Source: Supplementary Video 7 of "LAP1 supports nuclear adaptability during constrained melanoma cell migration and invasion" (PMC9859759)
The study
The authors compare human melanoma cell lines in migration through narrow pores and invasion into collagen, and examine nuclear envelope blebs and the two LAP1 isoforms, LAP1B (long) and LAP1C (short), which differ in their amino terminus.

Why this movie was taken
It is a fluorescence recovery after photobleaching (FRAP) experiment on one live nucleus with a nuclear envelope bleb, in a WM983B cell (from a metastatic melanoma) stably expressing both LAP1B-GFP (green; carries M122A so that only the long isoform is made) and LAP1C-mRuby3 (magenta). This is the merged view; overlap looks whitish. Per the methods, five pre-bleach values were taken, then 1.3 x 1.3 µm squares at the main nuclear envelope and at the bleb were bleached, and fluorescence was measured every second for 200 cycles (LSM 880, 63x objective, 37°C). The printed clock runs from 0 to 199 sec. Scale bar 5 µm. Single panel.

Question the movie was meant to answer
After bleaching, does the signal of each isoform return, how fast and how fully, and does this depend on the isoform or on the site (main envelope or bleb)?

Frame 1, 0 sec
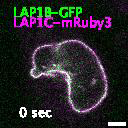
LAP1 is a single-pass protein of the inner nuclear membrane. Its amino terminus faces the nucleoplasm, where it can contact lamins and chromatin, and its luminal domain is known from other work to activate torsin ATPases. LAP1B and LAP1C differ only in that amino terminus, so a difference in their mobility would point to the extra LAP1B segment as a tether. Bleaching destroys fluorophores but leaves the protein in place, so over 200 seconds a spot should refill mainly by unbleached molecules diffusing along the membrane, with little from new synthesis. A tethered pool would leave a lasting gap. At a bleb, where the lamina is often thin or altered, tethering might be weaker, although a narrow neck could also slow refilling.

The envelope still looks unbleached: both isoforms line an essentially continuous rim around a deeply indented nucleus, with no clear square gap. The small protrusion at the end of the indented side is probably the bleb, and it carries both isoforms strongly, so neither is excluded from it. LAP1C looks relatively stronger along parts of the convex side, though tag brightness prevents comparing amounts. The patchy signal beside the indentation and inside the nucleus is probably folded or obliquely cut envelope.

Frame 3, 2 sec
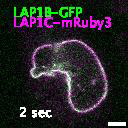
The LAP1 pools are still at their pre-bleach steady state, as expected if these are among the five baseline readings. Over two seconds neither isoform is lost from the main envelope or the bleb, and the bleb membrane keeps both at high levels, so any exchange already under way is invisible because fluorescent molecules replace one another.

The rim looks fainter and more diffuse at the shallow notch on the convex side, where the two lobes meet. It was already weak there at the start, and diffuse signal runs inward from it, so the envelope probably folds or tilts through the focal plane at this point rather than having been bleached; a small vertical shift of the nucleus could produce the change. The grainy signal along the indentation flickers without a lasting trend. This stable baseline matters because later losses and returns will be judged against it.

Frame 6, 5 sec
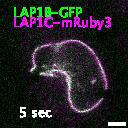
Both LAP1 isoforms have now been bleached at two sites, so from here on returning signal reports unbleached molecules moving in. The rim was intact through 4 sec, matching five baseline readings. At 5 sec LAP1B and LAP1C are both missing from the outer part of the bleb and from a stretch of main envelope on the convex side, near the rounded end of the nucleus. The membrane is presumably still there, carrying dark LAP1.

Both gaps have sharp edges and no obvious refilling by either isoform, so little fluorescent protein has crossed them yet. The main-envelope gap can refill from both flanks. The bleb keeps a bright piece of wall near its base on one side and bright envelope on the other, which are its nearest visible sources. Both gaps look wider than 1.3 µm, perhaps from light spread or exchange during bleaching.

The rim at the convex notch is continuous again, supporting a focal change there rather than bleaching.

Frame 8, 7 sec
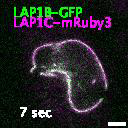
Neither LAP1 isoform has visibly refilled either bleached site two seconds on, so most of the protein is probably moving slowly in the inner nuclear membrane. Both gaps stay dark for LAP1B and LAP1C alike. The bright wall at the bleb base still stops abruptly, and the two flanks of the main-envelope gap have not drawn together. The tips of those flanks vary slightly in sharpness and in isoform balance, but no more than the rest of the rim does between readings.

In other work, unanchored membrane proteins in the connected ER diffuse at roughly 0.4 µm²/s, fast enough to blur a gap of this size noticeably within seconds. The persistent edges therefore hint at binding to lamins or chromatin, although the bleach probably also darkened membrane above and below this plane, which would slow refilling. It is too early to separate the isoforms or the two sites: a modest mobile fraction could still be hidden in the noise.

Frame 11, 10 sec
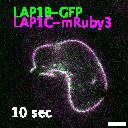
LAP1B still has not moved into the bleached membrane five seconds after bleaching, and most LAP1C has not either, which strengthens the case for slow or tethered protein. The main-envelope gap, about 2.5 µm wide, remains dark in both isoforms. At the ER-like diffusion rate mentioned earlier, molecules would spread roughly 2 µm in this time and the edges should have softened clearly.

The bleb adds a second clue, and here the isoforms may already be parting. Its surviving wall near the base sits directly beside bleached membrane, so exchange should dim this small bright piece as its molecules mix with dark ones. Its LAP1B stays steady and its end stays abrupt, so LAP1B is probably restrained within the bleb. Its LAP1C has slipped by roughly a tenth since 7 sec while the neighbouring rim has not, so some LAP1C is probably leaving already. The matching gain in the bleached bleb is only a trace, hardly above noise in a single reading.

The shifting isoform balance along the indentation reverses from second to second, so it is not evidence of redistribution.

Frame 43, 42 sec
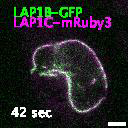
LAP1C is exchanging into both bleached sites while LAP1B is not, so the isoforms clearly differ in mobility. The surviving wall at the bleb base, which carried both at 10 sec, is now dominated by LAP1B. Its LAP1C has fallen about 40% below the pre-bleach level, against about 10% on the intact rim, while its LAP1B has barely changed since the bleach. LAP1C has therefore probably spread from the wall into bleached membrane while dark LAP1C moved in. The faint LAP1C haze in the bleached part of the bleb fits this: averaged over neighbouring seconds it is about a quarter of its original level.

The main-envelope gap is still dark for LAP1B, but LAP1C there has also climbed to about a quarter of the rim level. It is lowest at the centre and rises toward both flanks, as expected if it diffuses in along the membrane from each side. The extra amino-terminal segment of LAP1B probably adds a lamin or chromatin tether.

General mRuby3 fading explains only a small part of the wall's change, but it probably accounts for the modest shift toward LAP1B along the rest of the indentation.

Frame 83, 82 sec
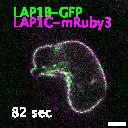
LAP1C is now returning to bleached membrane while LAP1B is not, so the mobility difference seen by 42 sec is holding up. In the bleb, LAP1C has grown from a haze into a dim signal that, averaged over neighbouring seconds, traces the bleb's outline around a darker interior. It is therefore refilling the bleb membrane itself, beside a surviving wall still dominated by LAP1B. That pairing fits exchange: LAP1C leaves the wall and spreads into the bleached part, while most LAP1B stays put. The bleb neck does not seal off LAP1C, though it may slow it.

The main-envelope gap also carries LAP1C, graded down from both flanks to a shallow minimum, but little LAP1B. LAP1C thus appears mobile at both sites, at roughly 35-40% of the level expected from the unbleached rim after 77 seconds. Slow diffusion or a bound LAP1C fraction could explain the shortfall.

The extra LAP1B segment probably anchors it to lamins or chromatin, even in the bleb. In other cells LAP1C is extracted from nuclear membranes more easily than LAP1B, as expected if it binds less tightly (PMC4252041). Spontaneous mRuby3 recovery could add some signal, but would not explain LAP1C loss from the unbleached wall.

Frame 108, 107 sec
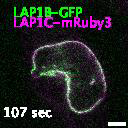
LAP1B still does not re-enter either bleached site to any clear extent 102 seconds after bleaching, while LAP1C keeps gaining in both. In the bleb, LAP1C persists along the outline from reading to reading, and LAP1B holds the neighbouring wall as a bright segment that still ends abruptly. In the main-envelope gap, LAP1C bridges the flanks without comparable LAP1B.

The gain since 82 sec is easy to miss, because general mRuby3 fading has dimmed the whole rim by over a fifth since the start and works against it. Judged against the intact rim, LAP1C has reached about half its former level in the main-envelope gap and about 40% in the bleb. Refilling is therefore slow rather than finished. The LAP1C share of the surviving bleb wall has stopped falling relative to the rim, so this small piece has probably already mixed its mobile LAP1C with its surroundings. The similar pattern at both sites argues that the isoform matters more than the bleb neck, with LAP1B's extra segment the probable tether.

LAP1B also dominates the folded envelope beside the bleb. LAP1C there has dimmed no more than on the distant rim, so fading, not exchange, probably explains most of that shift.

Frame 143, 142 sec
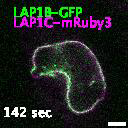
LAP1C is still slowly entering both bleached sites, while most LAP1B remains fixed in place 137 seconds after bleaching. In the bleb, LAP1C is somewhat clearer than at 107 sec. Averaged over neighbouring seconds it forms a continuous curved outline from the surviving wall to the neighbouring envelope, around a dimmer interior, so it is spread along the bleb membrane rather than filling its inside.

In the main-envelope gap, LAP1C again spans the bleached stretch, dimmer than the intact rim, with little LAP1B. Its absolute brightness has hardly changed since 107 sec, but the rim around it has faded further, so its share of the rim level has edged up. Both sites now stand near half of what the rim predicts, which favours a slow mobile pool still exchanging.

LAP1B still ends abruptly at the edges of both sites. Some LAP1C also remains in the bleb wall, as expected if exchange mixes bright and dark molecules rather than emptying the membrane. The isoform difference therefore holds at both sites, consistent with LAP1B's extra amino-terminal segment binding lamins or chromatin, though the binding partner cannot be identified here.

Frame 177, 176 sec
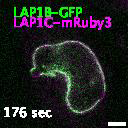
LAP1C keeps occupying both bleached sites while most LAP1B stays anchored outside them, so the isoform difference has now lasted 171 seconds after bleaching. In the bleb, LAP1C still follows the outline, with an outer edge brighter than its interior. That fits protein spread along the bleb membrane rather than loose inside it, although the outline is indistinct in some single readings. LAP1B still ends sharply at the surviving wall and at the envelope on the other side.

In the main-envelope gap, LAP1C forms a distinct bridge between flanks that carry both isoforms, still dimmer than the intact rim and without comparable LAP1B. Neither site is clearly brighter in LAP1C than at 142 sec. Allowing for fading of the rim, the bleb has hardly gained, at about half its expected level, and the main envelope has gained slightly, to about 60%. Refilling is therefore slow, and the bleb at least may be near a plateau. If LAP1C has a bound fraction, it is probably smaller than LAP1B's, because the shared part of the protein could also bind partners, only less firmly.

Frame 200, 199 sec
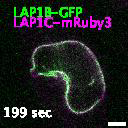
At the end of the recording, LAP1C has partly repopulated both bleached sites while most LAP1B has not, 194 seconds after bleaching. LAP1C persists in the bleb and as a dim bridge across the main-envelope gap. LAP1B still ends at the surviving bleb wall and the envelope opposite, and its gap on the main envelope is as wide as it was just after bleaching. Allowing for a loss of about a third of mRuby3 signal along the whole rim, LAP1C stands at about half its expected level in the bleb and close to two thirds in the main envelope, against about 5% for LAP1B in the main envelope. Neither site has clearly gained LAP1C in absolute terms since 176 sec, so its remaining exchange is slow. In single readings the bleb looks like a compact patch, but averaged over the last ten its edge is still brighter than its interior, so LAP1C does line the bleb membrane.

The shared pattern suggests that isoform matters more than site, with LAP1B's extra amino-terminal segment probably anchoring it to lamins or chromatin even in the bleb. The bleb's slightly lower recovery comes from one small site and needs more nuclei.

A short streak carrying both isoforms inside the nucleus has sharpened, probably an envelope fold entering focus, so slight focal drift limits fine brightness comparisons.

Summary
LAP1 sits in the inner nuclear membrane, where it either diffuses or is held by nuclear partners, probably lamins or chromatin. From 0 to 4 sec both isoforms lined the envelope and the bleb. At 5 sec the bleach removed both signals from the outer bleb and from a stretch of convex envelope about 2.5 µm wide. At 7 sec both gaps were dark. By 10 sec LAP1C was beginning to leave the surviving bleb wall. By 42 sec it had regained about a quarter of the rim level at both sites, by 107 sec 40–50%, and by the end about half in the bleb and close to two thirds on the main envelope. LAP1B reached only about 5% in the main-envelope gap, whose width did not change.

mRuby3 faded by about a third along the whole rim, whereas LAP1B-GFP faded little. Fading hides part of the LAP1C return and tilts the balance toward LAP1B everywhere, but it does not explain the bleb wall: by 42 sec the wall had lost about 40% of its LAP1C and the rim about 10%. LAP1C loss there and LAP1C gain next to it are the two sides of one exchange. On the main envelope, LAP1C filled in from both flanks toward the centre, as diffusion along the membrane predicts.

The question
The movie, with the single-isoform views of the same nucleus, answers this for one cell. LAP1C returns slowly and incompletely at both sites, and LAP1B hardly returns within 194 seconds. Compare 7 sec, when both gaps are dark for both isoforms, with 142 and 199 sec, when LAP1C occupies both gaps and LAP1B still breaks off at their edges. The slow return, over about a minute or more, suggests that even LAP1C binds something. Site matters much less: after allowing for fading, the bleb lags the main envelope slightly, but one small bleb with a partly dimmed supply cannot show that this is general. Biochemistry agrees with the isoform difference, since LAP1C is extracted from nuclear membranes more easily than LAP1B (PMC4252041) and lacks LAP1B's first 122 amino acids (PMC10138496). The movie does not identify the tether, and the tags differ between isoforms. Mobile fractions need more nuclei and a longer recording, because LAP1C on the main envelope may not have reached its plateau.

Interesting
1. Relative to LAP1C, LAP1B is about one and a half times richer on the indented side than on the convex rim, and it was so before bleaching; fading later makes this more visible. LAP1B might prefer binding sites at concave or folded envelope. Confidence is moderate that the bias is real and low for its cause, as overlapping folds complicate the ratio. Ratio imaging in z-stacks with swapped tags, plus lamin staining, would test it.

2. A LAP1C haze lies outside the nucleus, notably beside the indentation, from the first reading, with little LAP1B counterpart. A less tethered isoform could leave a pool in the connected ER that helps refill the gaps, although the inward filling from the flanks points to the envelope as the main supply. Confidence is moderate that the haze is real and low for its identity, since cleaved tag or autofluorescence could contribute. An ER marker, and continuous bleaching of the ER while watching the rim, would test it.

3. The lobe away from the bleb slowly changes: its convex side moves inward by roughly 0.7 µm over the movie while its concave side moves by 0.2–0.4 µm. The convex notch, by contrast, deepens and flattens repeatedly without a lasting trend. Cytoskeletal forces may be reshaping the nucleus, but tilt or focal drift could contribute. Volume imaging with and without actomyosin or microtubule inhibitors would separate these.

